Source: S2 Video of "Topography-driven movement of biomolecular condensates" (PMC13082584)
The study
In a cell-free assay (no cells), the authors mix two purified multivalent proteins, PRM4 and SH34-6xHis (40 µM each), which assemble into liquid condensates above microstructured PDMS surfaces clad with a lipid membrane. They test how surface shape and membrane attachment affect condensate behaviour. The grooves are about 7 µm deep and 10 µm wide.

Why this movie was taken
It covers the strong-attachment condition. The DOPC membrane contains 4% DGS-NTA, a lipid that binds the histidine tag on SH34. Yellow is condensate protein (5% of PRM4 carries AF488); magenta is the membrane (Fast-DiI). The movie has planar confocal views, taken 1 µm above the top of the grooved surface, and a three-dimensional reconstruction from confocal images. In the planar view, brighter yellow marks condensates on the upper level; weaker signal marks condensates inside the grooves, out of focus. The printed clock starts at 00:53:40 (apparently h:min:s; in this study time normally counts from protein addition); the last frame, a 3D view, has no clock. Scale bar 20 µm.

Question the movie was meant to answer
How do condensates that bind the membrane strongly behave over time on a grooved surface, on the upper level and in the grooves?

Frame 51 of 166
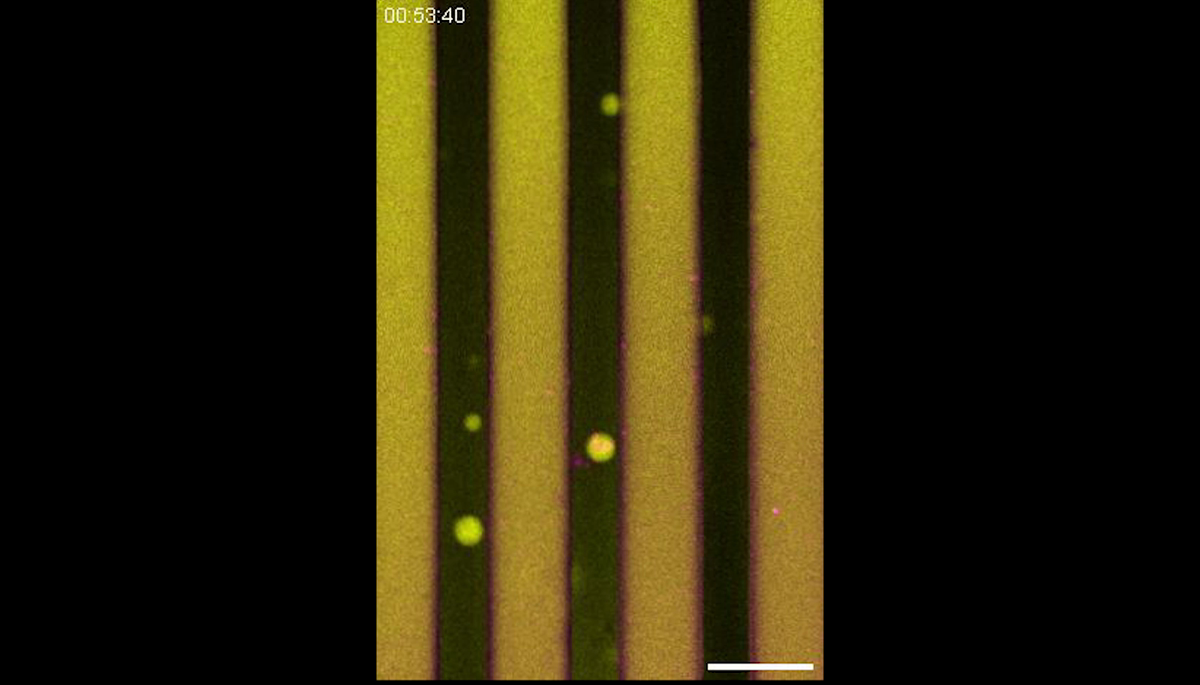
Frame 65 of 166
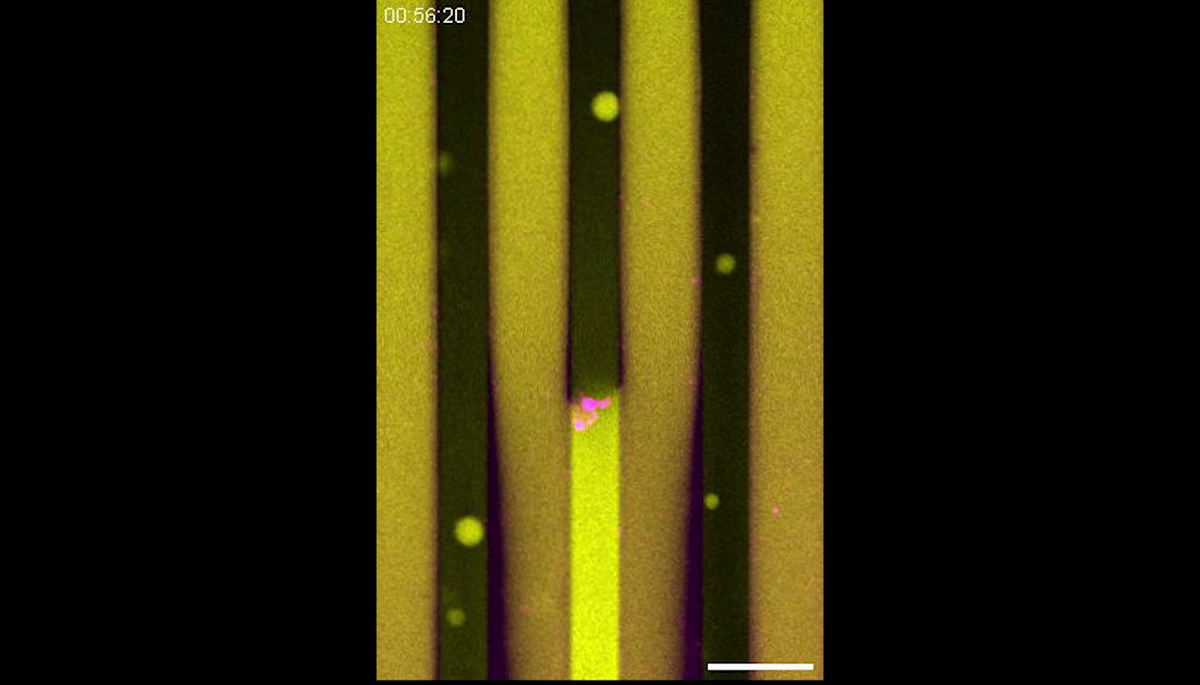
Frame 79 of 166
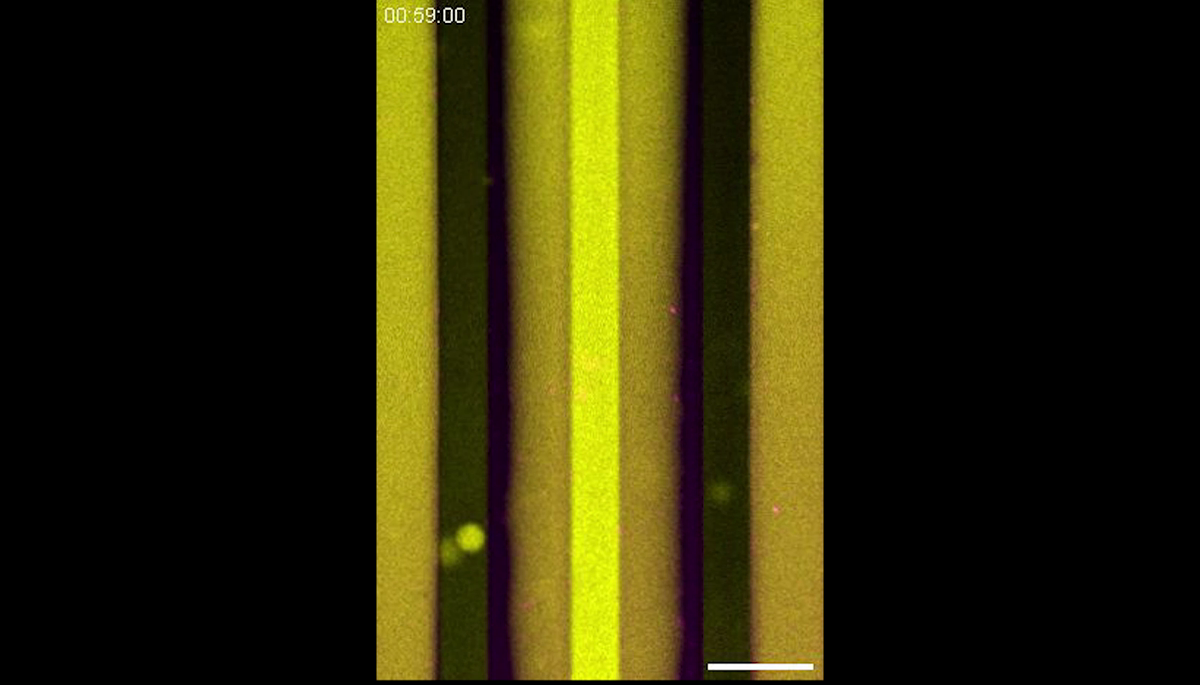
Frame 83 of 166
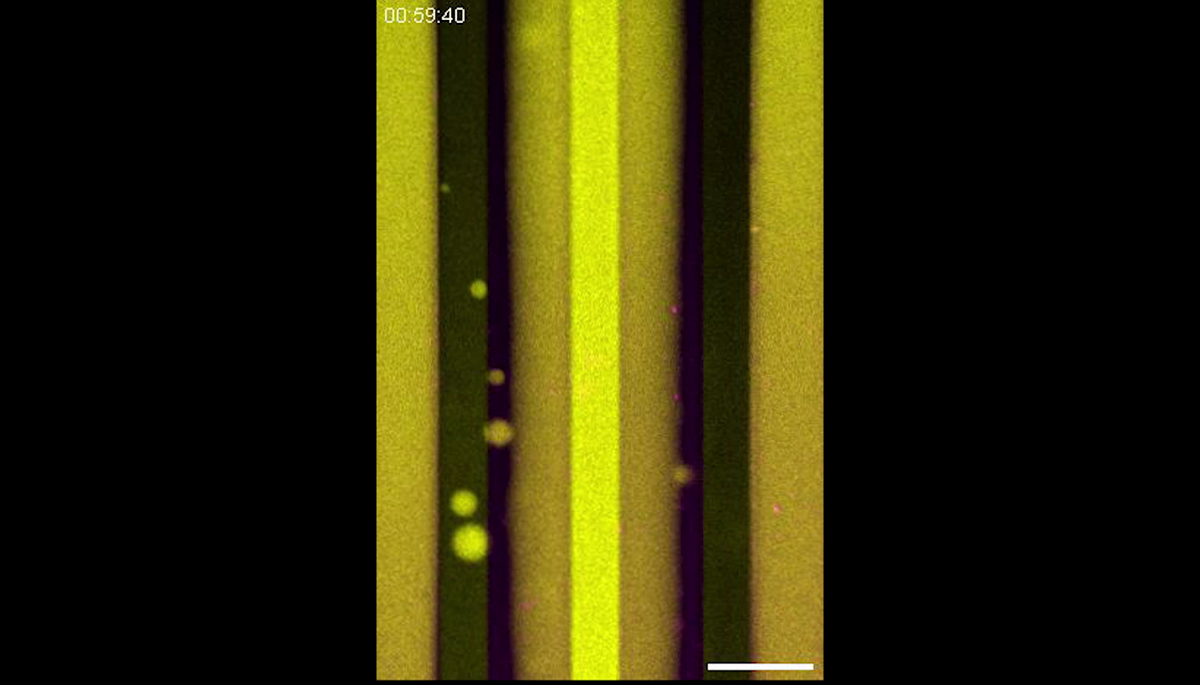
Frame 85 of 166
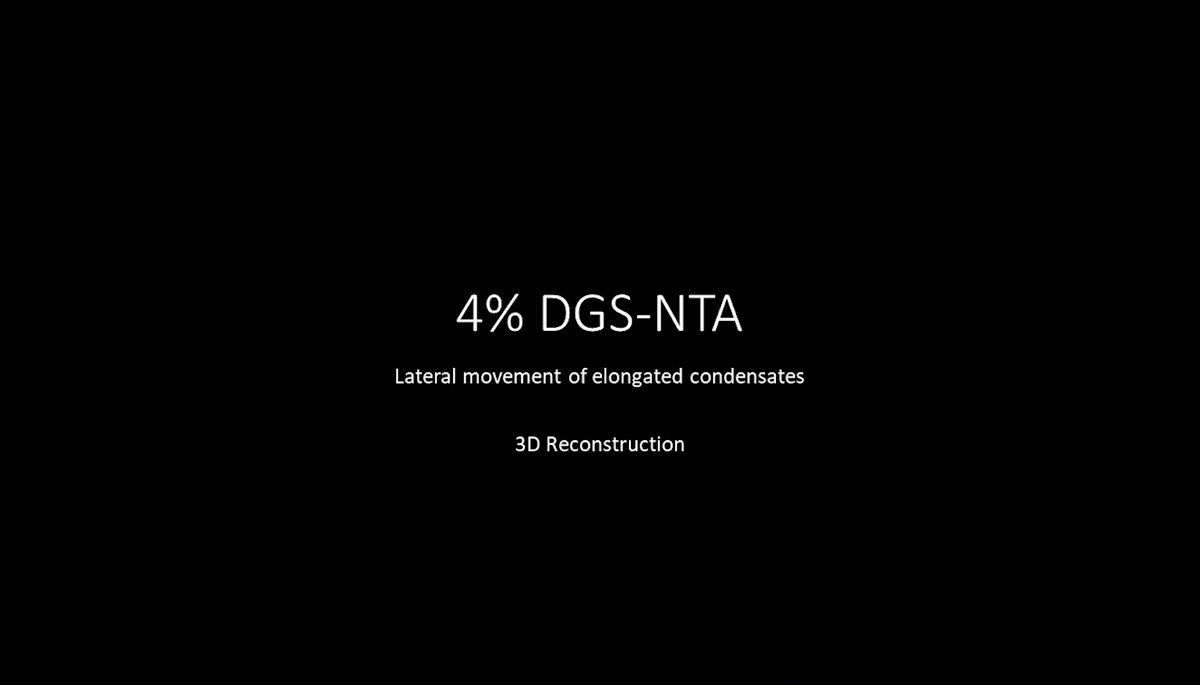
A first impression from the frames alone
Ridge liquid may flow backward while groove liquid flows forward: a counterflow around the joining front. Seen: a small Fast-DiI speck sits on the pinned far edge of this dome before joining. Between 56:20 and 57:40 a speck matching it moves about 4 µm inward and about 6–7 µm along the ridge, opposite to the front, then stops. A second speck nearer the start of joining does much the same between 56:20 and 57:00, by a few µm. A speck on the adjacent unjoined ridge stays put, so stage drift is unlikely. Over a similar period the groove lipid clump moves the other way, with the front. Established: liquid flows from high to low Laplace pressure. Inference: tall domes ahead of the front push liquid back along the ridge to the drained section and then into the groove, while groove liquid is pushed forward under the next stretch. The notes describe only sideways drainage and forward groove flow. Distances are estimated from contact sheets, and speck identity across 40 s gaps is not certain.

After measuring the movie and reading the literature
Two edge specks slide backward as joining advances
As liquid protein strips on two ridges zip together with the liquid in the groove between them, two lipid specks on one strip's outer edge slide about 5–6 µm backward while a lipid clump in the groove is carried forward; whether the liquid itself flows in opposite directions was not tested.

In this cell-free assay, condensate liquid sits as long domes on ridges and, lower down, inside the grooves. When one groove joins the domes on both sides, the join runs along the groove like a zip and pulls the domes inward. The paper reports that (Fig 6). The question was whether ridge liquid also runs backward while groove liquid runs forward.

What is missing comes first. No tracer inside the liquid, no faster imaging and no second zipper event is available, so liquid flow is untested. The one runnable test of the proposed driver went against it: domes ahead of the front do not shrink but widen slightly, so they are not visibly feeding liquid back over a distance.

What is seen: of three ridge specks followed through the front's passage, two moved backward and one did not. The two are on the outer edge of one dome. Speck A slid 4.3 µm inward and 6.2 µm back in 80 s and stopped; speck B slid 3.2 µm inward and 5.2 µm back. The third, mid-ridge on the other dome, shifted slightly inward with no axial motion. Of two edge specks on that other dome, neither could be followed through; one began to move the same way before it was lost. Meanwhile the groove clump went 9–14 µm forward and stretched.

A is secure: an automatic linker follows it through all ten time points. B is less so, because the linker split it at its jump. Stage drift fails, since clear control specks moved 4 px or less when A moved 21 px; yet some edge specks on unjoined ridges creep slowly by up to 2–3 µm in six minutes, unexplained. Edge retraction fails too: a point carried normal to the measured edge would go about 1 px forward. So the specks slid along the edge.

Whether that means counterflow is open. Local capillary pressure differences around the front would give it, but so would dragging of contact-line debris by a contracting surface. The clump's first step may be pushing by the meniscus, since its leading edge sits at the front at 56:20. I put bulk counterflow near the front at about 0.4.

The displaced specks are visible in the published Fig 6A but unmarked, and the passages I read do not mention axial flow. The nearest known result I opened is water on microgrooves, where ridge droplets are sucked into grooves that then drain along their length (PMC10795191). What remains new is a small one: two edge specks sliding back beside a zipper front, in one event. The physics would be ordinary capillarity.

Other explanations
1) Interface-only motion (about 0.4): aggregates at the contact line dragged as the line unpins and the surface contracts, without net bulk counterflow. For: both specks start on the pinned edge and end on or just inside the new edge (673–676 px; edge 674–678); the mid-ridge speck shows no axial motion. Against: some liquid must move with the surface. Not separable here.
2) Meniscus pushing the groove clump (about 0.5 for its first 7 µm; compatible with the others): at 56:20 its leading edge (402 px) is at the front (401 px). Against as the whole account: it gains a further 7 µm (upper part) by 57:00, when the front is about 100 px ahead.
3) Drift or distortion (below 0.05 for A and B): controls moved 4 px or less in the same interval. The slow creep of some edge specks on unjoined ridges is unexplained.
4) Mistaken identity (A about 0.03, B about 0.12): B is fainter, the linker split it, and faint edge peaks can jump 10–19 px.
5) Optical shift from refraction or focus (below 0.05): A sharpens, so its height changed, but 6 µm along the ridge is too much.

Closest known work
Nearest opened: PMC10795191 (passages), water on microgrooved silicon: droplets on ridges are sucked into grooves by coalescence and the grooves drain along their length by Laplace pressure. Same ridge-to-groove-to-axial routing; differs in liquid and has no continuous zipper, and I saw no backward motion on ridges.
PMC13082584 (source, opened): same event, zipper and sideways pull, no axial flow.
PMC11036382 (passages): same group; condensates stretch along grooves and fuse directionally by capillary forces; no tracers or opposed flow seen.
PMC5431963 (passages): coalescence and Laplace-driven flow on tracks; no counterflow found.
PMC8514506 and PMC13256346: abstracts only, not opened; condensate fusion dynamics and membrane-tether wetting theory.
Left as new: backward sliding of two edge specks beside a zipper front. Ten searches found no such report; fluid-mechanics literature outside PMC was not searched.

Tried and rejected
Deflation of domes ahead of the front: not found, slight widening instead; the same measures do detect the joined domes (brightness ratio 0.92 to 0.76, edges moving 10–20 px).
Riding the receding edge as the cause: rejected, predicts about 1 px forward.
Automatic census of specks: A linked throughout, B split at its jump, left-dome edge specks lost.
Strip cross-correlation for drift: dominated by the static edge stripe, not used.
3D segment: no edge specks resolvable.
Mass balance from Fig 6B: too coarse.
Bright spot at the inner right-dome edge (y 652 to 542 to 530): identity over 110 px unsafe, not used.

